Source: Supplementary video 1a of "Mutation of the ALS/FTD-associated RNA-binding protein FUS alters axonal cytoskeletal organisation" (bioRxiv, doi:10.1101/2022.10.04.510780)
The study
The authors express GFP alone, or GFP-tagged wild-type FUS, FUS(P525L) (ALS-associated mutant) or FUS(16R) (mimic of the hypomethylated FUS in FTD), in Xenopus laevis embryos by injecting mRNA at the four-cell stage. They examine actin, tubulin, stiffness and branching in axons of retinal ganglion cells (RGCs).

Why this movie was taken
It belongs to a set showing the tagged FUS proteins in live axons; this one is wild-type FUS. Eye primordia were cultured at stage 33-34 on poly-L-lysine and laminin, and axons were filmed after overnight outgrowth. Single panel, greyscale; the signal is GFP-tagged FUS(WT). Scale bar 5 µm. The legend gives one minute at one frame per second, played at 5x, but this file has 30 frames, so the real interval is uncertain. No clock is printed. The legend names only the RGC axon, and the microscope used for this movie is not stated.

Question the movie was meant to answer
How is wild-type FUS distributed along a living RGC axon, and does that distribution change over the recording?

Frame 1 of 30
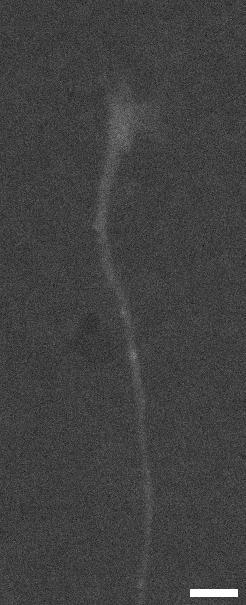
A retinal ganglion cell has extended an axon over laminin, and the tagged wild-type FUS fills it as a faint, mostly continuous signal, from the thin shaft into the wider end, which is probably the growth cone. A dimmer, thinner lobe spreads from one side of that end, as a flat lamella would. In the retina, these axons leave the eye and steer to the tectum, with actin driving the growth cone's protrusions while microtubules support the shaft and carry cargo. From other work, FUS is mainly nuclear, imported by transportin through its C-terminal signal, but a smaller pool in axons binds RNA and can influence transport and local translation. Its disordered domains let it condense, and arginine methylation and transportin restrain this; in Xenopus retinal axons, hypomethylation or added arginines increase FUS granules [PMC5927716]. The P525L mutant weakens import and 16R favours condensation, so wild-type FUS is the baseline here.

At this moment most axonal FUS looks dispersed. One small brighter spot sits in the shaft about 21 µm behind the base of the growth cone, with a weaker one nearby; it could be an RNA-protein granule, a FUS condensate or simply a thicker stretch of axon. The stronger signal in the growth cone may likewise reflect greater volume, since no cytoplasmic filler is shown for comparison. Whether the spot moves, persists or dissolves will help separate these readings.

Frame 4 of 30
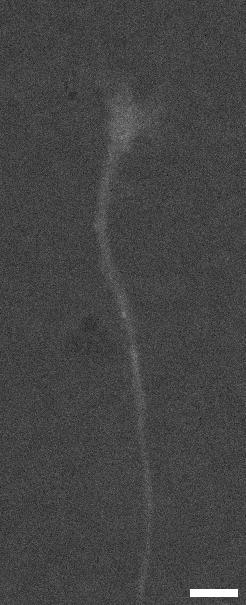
The axon keeps its wild-type FUS mostly dispersed over this interval, with no visible redistribution between shaft and growth cone. The brighter spot in the shaft stays at the same place, though it looks weaker by this frame, and a second, smaller spot about 4 µm nearer the growth cone also holds its position. Neither behaves like cargo on a sustained microtubule run: motors commonly move at around 1 µm/s, so at one to two seconds per frame, such a run would have carried a granule several micrometres.

The spots could be paused or anchored RNA-protein granules, or small FUS condensates exchanging with the surrounding pool, but a fixed local thickening of the axon would also stay put. The dimming is too slight, against this noise, to count as dissolution. The growth cone does not measurably advance, and its faint edges vary too little to show real protrusion.

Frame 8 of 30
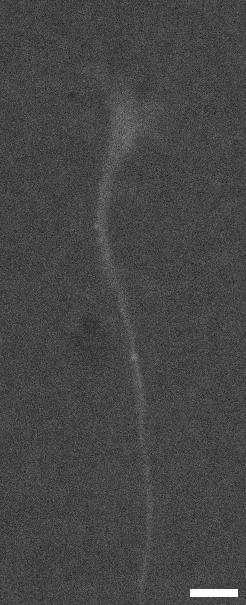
The axon now separates its two FUS spots by behaviour. The one farther from the growth cone stays in place and is again distinct, within about 0.3 µm of where it was, so its earlier dimming was not dissolution. The one about 4 µm nearer the growth cone fades into the shaft signal by frames 7 to 8 without visibly travelling. A small condensate losing FUS to the surrounding pool would do this, but so would a granule leaving focus, and the signal is barely above noise. The lasting spot still fits an anchored granule or a local thickening. Most wild-type FUS remains dispersed.

The growth cone fills its margins a little more. The side lobe, present from the start, carries somewhat more FUS relative to the body from frame 5 onward. A thin process reaches about 5 µm ahead of the main body; it was already there as a bare thread in the first frames, and its base is broader by frames 7 and 8. Cytoplasm entering existing protrusions over an actin scaffold is plausible, although a focus change could look similar. The growth cone's main body has not advanced.

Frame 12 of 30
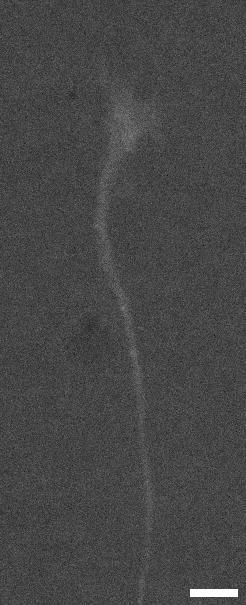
The growth cone holds its shape over this interval: its side lobe keeps the fuller FUS signal it gained earlier, with only frame-to-frame variation, and the thin leading process persists. That persistence supports a real filopodium-like process. Actin turnover probably maintains these margins, with soluble FUS passively following the available volume, and the main body does not advance.

In the shaft, the lasting FUS spot stays put and clear through frame 11. At frame 12 it is weaker but still distinct, and lies about 0.4 µm nearer the growth cone, slightly more than its earlier jitter, so I would watch it for movement rather than call this dissolution. A weak signal also appears intermittently at frames 10 and 12 just ahead of where the second spot faded, which could be that granule shifting or a separate one.

A weaker spot at the axon's bend, roughly 7 µm behind the base of the growth cone, remains in place and could be a held granule or a local thickening. No spot makes a fast directed run, and most wild-type FUS remains dispersed.

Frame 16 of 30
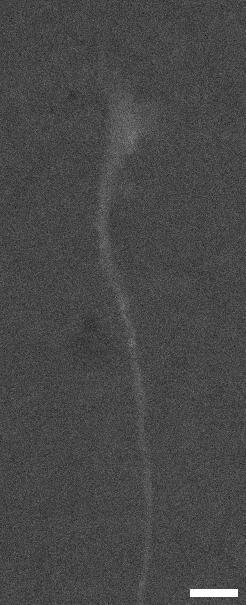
The axon's lasting FUS spot steps toward the growth cone. It lies roughly 1 µm farther forward at frame 16 than at frames 12 to 13, with most of the shift at frame 14, while the weaker spot at the bend stays put. The whole axon has therefore not simply drifted, and the shift is several times the spot's earlier jitter. At one to two seconds per frame this is about 0.1 to 0.35 µm/s, slower than a typical sustained motor run. A granule making short, interrupted moves on microtubules would fit, as would a small thickening sliding along the shaft; a thickening fixed in the axon would not. In Xenopus retinal axons, RNA granules show static or oscillating, slow and fast states, and the brighter ones tend to be slower [PMC6333918].

The growth cone holds its position while its edge still fluctuates. The side lobe is clearest at frames 14 to 15 and fainter at 16. FUS also brightens gradually at the outer rear corner of the growth cone, probably as cytoplasm thickens there. Actin remodelling or focus could explain both. Most wild-type FUS remains dispersed, with no measurable shift between shaft and growth cone.

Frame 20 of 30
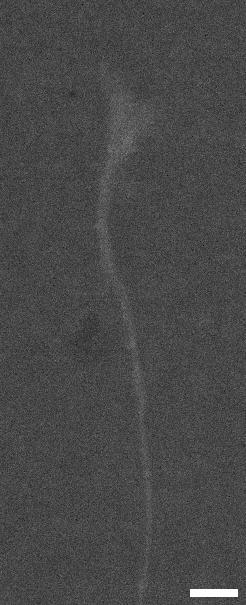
The axon's lasting FUS spot keeps the ground it gained. From frames 17 to 20 it rests within about 0.2 µm of its new place, more than 1 µm nearer the growth cone than where it began, and does not slide back. Jitter about one anchor point would have returned it, so a step followed by a hold fits better: a granule that moved briefly and then paused or docked again. It is dimmer than at the start but remains distinct from the shaft, and since the whole axon is dimming, probably by bleaching, this does not show dissolution. The weak spot at the bend holds its position throughout, which again rules out drift of the axon.

The growth cone reshapes its edge while its body stays in place. The side lobe persists, though it begins to weaken by frame 20. The leading process keeps a broad base but loses its faint far end, so it is probably shortening. The base of the growth cone has widened by about half a micrometre where it meets the shaft, and FUS is brightest at this rear corner. That is probably its thicker central domain filling with cytoplasm rather than a site of FUS enrichment.

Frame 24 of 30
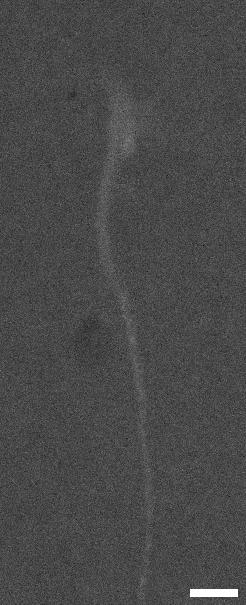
The growth cone is pulling in or thinning its side lobe, while the axon behind it stays in place. The FUS-filled lobe loses about a quarter of its signal relative to the body from frame 21 onward, and by frame 24 the body is a narrower column with a blunt shoulder where it meets the shaft. The leading process also becomes fainter and shorter. Local actin disassembly and retrograde flow could withdraw these margins, with soluble FUS following the lost volume, although a lobe lifting out of focus would look similar.

FUS remains bright at that rear shoulder, continuing the gradual build-up of earlier frames. This could be cytoplasm gathered into a thicker region or a local FUS accumulation; without a filler, I favour thickness, since the base has also widened.

In the shaft, the lasting spot is close to the noise in single frames but holds a consistent track, and it creeps about another 0.4 µm toward the growth cone over frames 22 to 24. The spot at the bend stays put through frame 23 and is faint at 24. Slow forward movement of one granule past a fixed neighbour is now the better reading than jitter. Most wild-type FUS remains dispersed.

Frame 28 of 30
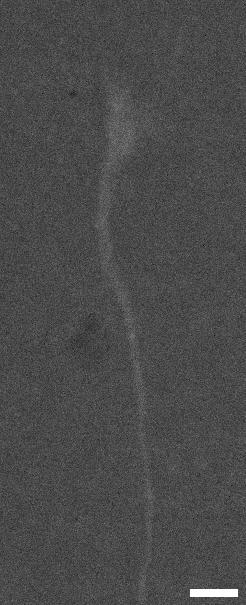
The axon's lasting FUS spot reaches roughly 19 µm behind the base of the growth cone, about 2 µm nearer than its starting place, and stands out again at frames 27 and 28. It lies where the slow forward track leads, so this is most simply the same spot still creeping, not a new one appearing. The bend spot remains in place. A granule moved in short steps along microtubules fits this better than a fixed docking site or a fixed swelling, and most wild-type FUS is still dispersed.

The growth cone does not restore its lost margin. The side lobe flickers slightly stronger at frame 26 but stays weaker than in the first half, and the leading process remains short. Its base stays as wide as before where it meets the shaft, while the FUS-bright rear corner evens out only a little. Cytoplasm redistributed toward the central body as the margins thin would explain all of this, with actin turnover the probable driver, although focus could contribute. The main body has neither advanced nor retracted.

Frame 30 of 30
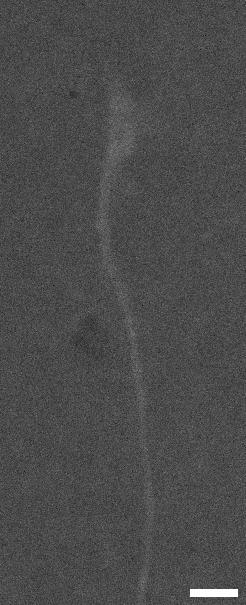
The axon ends the recording with wild-type FUS still mostly dispersed from shaft to growth cone and no measurable shift between them. Its lasting spot is faint at frames 29 and 30 but remains on its track, now about 2.4 µm nearer the growth cone than at frame 11, while the bend spot has not moved. Averaged over those frames this is about 0.06 to 0.13 µm/s, made of a quick step and a slow creep. That is below fast motor transport yet far above the bulk forward flow of the axonal cytoskeleton measured in chick neurons, about 13 to 18 µm per hour [PMC5544698]. A granule pulled by motors with frequent pauses or drag is therefore probable, with local sliding of the shaft's contents as the alternative.

The growth cone keeps its body in place but finishes with a smaller side lobe and a shorter leading process than it had earlier, so its margins have thinned without net advance or collapse. Wild-type FUS thus behaves mainly as a diffuse axonal pool, with one slowly moving spot and no fast granule run. Individual molecules could still exchange rapidly within that pool; testing that would need photobleaching recovery, and a cytoplasmic filler would separate local enrichment from thickness.

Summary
A retinal ganglion cell axon on laminin carries wild-type FUS mainly as a diffuse pool running from shaft into the presumed growth cone. In other work, FUS is mostly nuclear, with a smaller axonal pool that binds RNA. The 30 frames span roughly 30 to 60 seconds, since the interval is uncertain.

One FUS spot, about 21 µm behind the base of the growth cone, holds still to frame 11. It steps forward about 1 µm around frames 12 to 16, pauses to about frame 22, then creeps on, ending about 2.4 µm nearer the growth cone. A weak spot at the bend stays fixed throughout, so the axon itself did not drift. A second spot, 4 µm ahead of the first, fades by frame 8. No spot makes a fast, sustained run.

The growth cone neither advances nor collapses. Its side lobe is fullest from about frame 5 to 19, then weakens by about a quarter from frame 21 and does not recover, and its leading process shortens. Its base thickens where it meets the shaft from about frame 16. Actin turnover probably drives this, with soluble FUS filling the available volume.

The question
Wild-type FUS lies along the whole visible axon, mostly dispersed, with stronger signal in the wider growth cone and a few weak spots in the shaft. The balance between growth cone and shaft does not measurably change. The changes are local: one shaft spot moves slowly forward (frames 11 to 30), and FUS leaves the growth cone's thin margins while brightening at its rear.

The movie answers the question partly. It shows the diffuse distribution clearly, but the whole axon dims by about a quarter on the displayed scale, and noise, possible focus changes and the lack of a filler leave true enrichment and spot dissolution unresolved. One axon over a short recording cannot exclude rarer or slower redistribution.

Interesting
1. The axon moves one FUS spot slowly toward the growth cone past a stationary neighbour, at about 0.06 to 0.13 µm/s on average. Other axons in this set show spots moving several times farther per frame, so faster runs would have been resolvable. A slow RNA-protein granule, perhaps on an endosome, is likely; RNA granules in these axons often associate with endosomes, and the brighter ones are slower [PMC6333918]. Confidence is moderate to high for the movement, low for its cause. Imaging FUS with labelled RNA, endosomes and a filler, with and without microtubule disruption, would test it.

2. The growth cone's rear gains FUS gradually (frames 1 to about 16, then held) as its base widens and, later, its margins thin. Cytoplasm shifting into the central domain is more likely than a condensate. Confidence is low to moderate, because focus could contribute. A ratio of FUS to filler with labelled actin, with and without myosin II inhibition, would test it.

3. The growth cone withdraws its margins without advancing, so this axon may be pausing. Confidence is moderate for the lack of advance, low for a true pause, and light exposure could contribute. Longer filming with membrane and actin labels, compared with GFP-alone axons, would show whether it resumes and whether FUS matters.

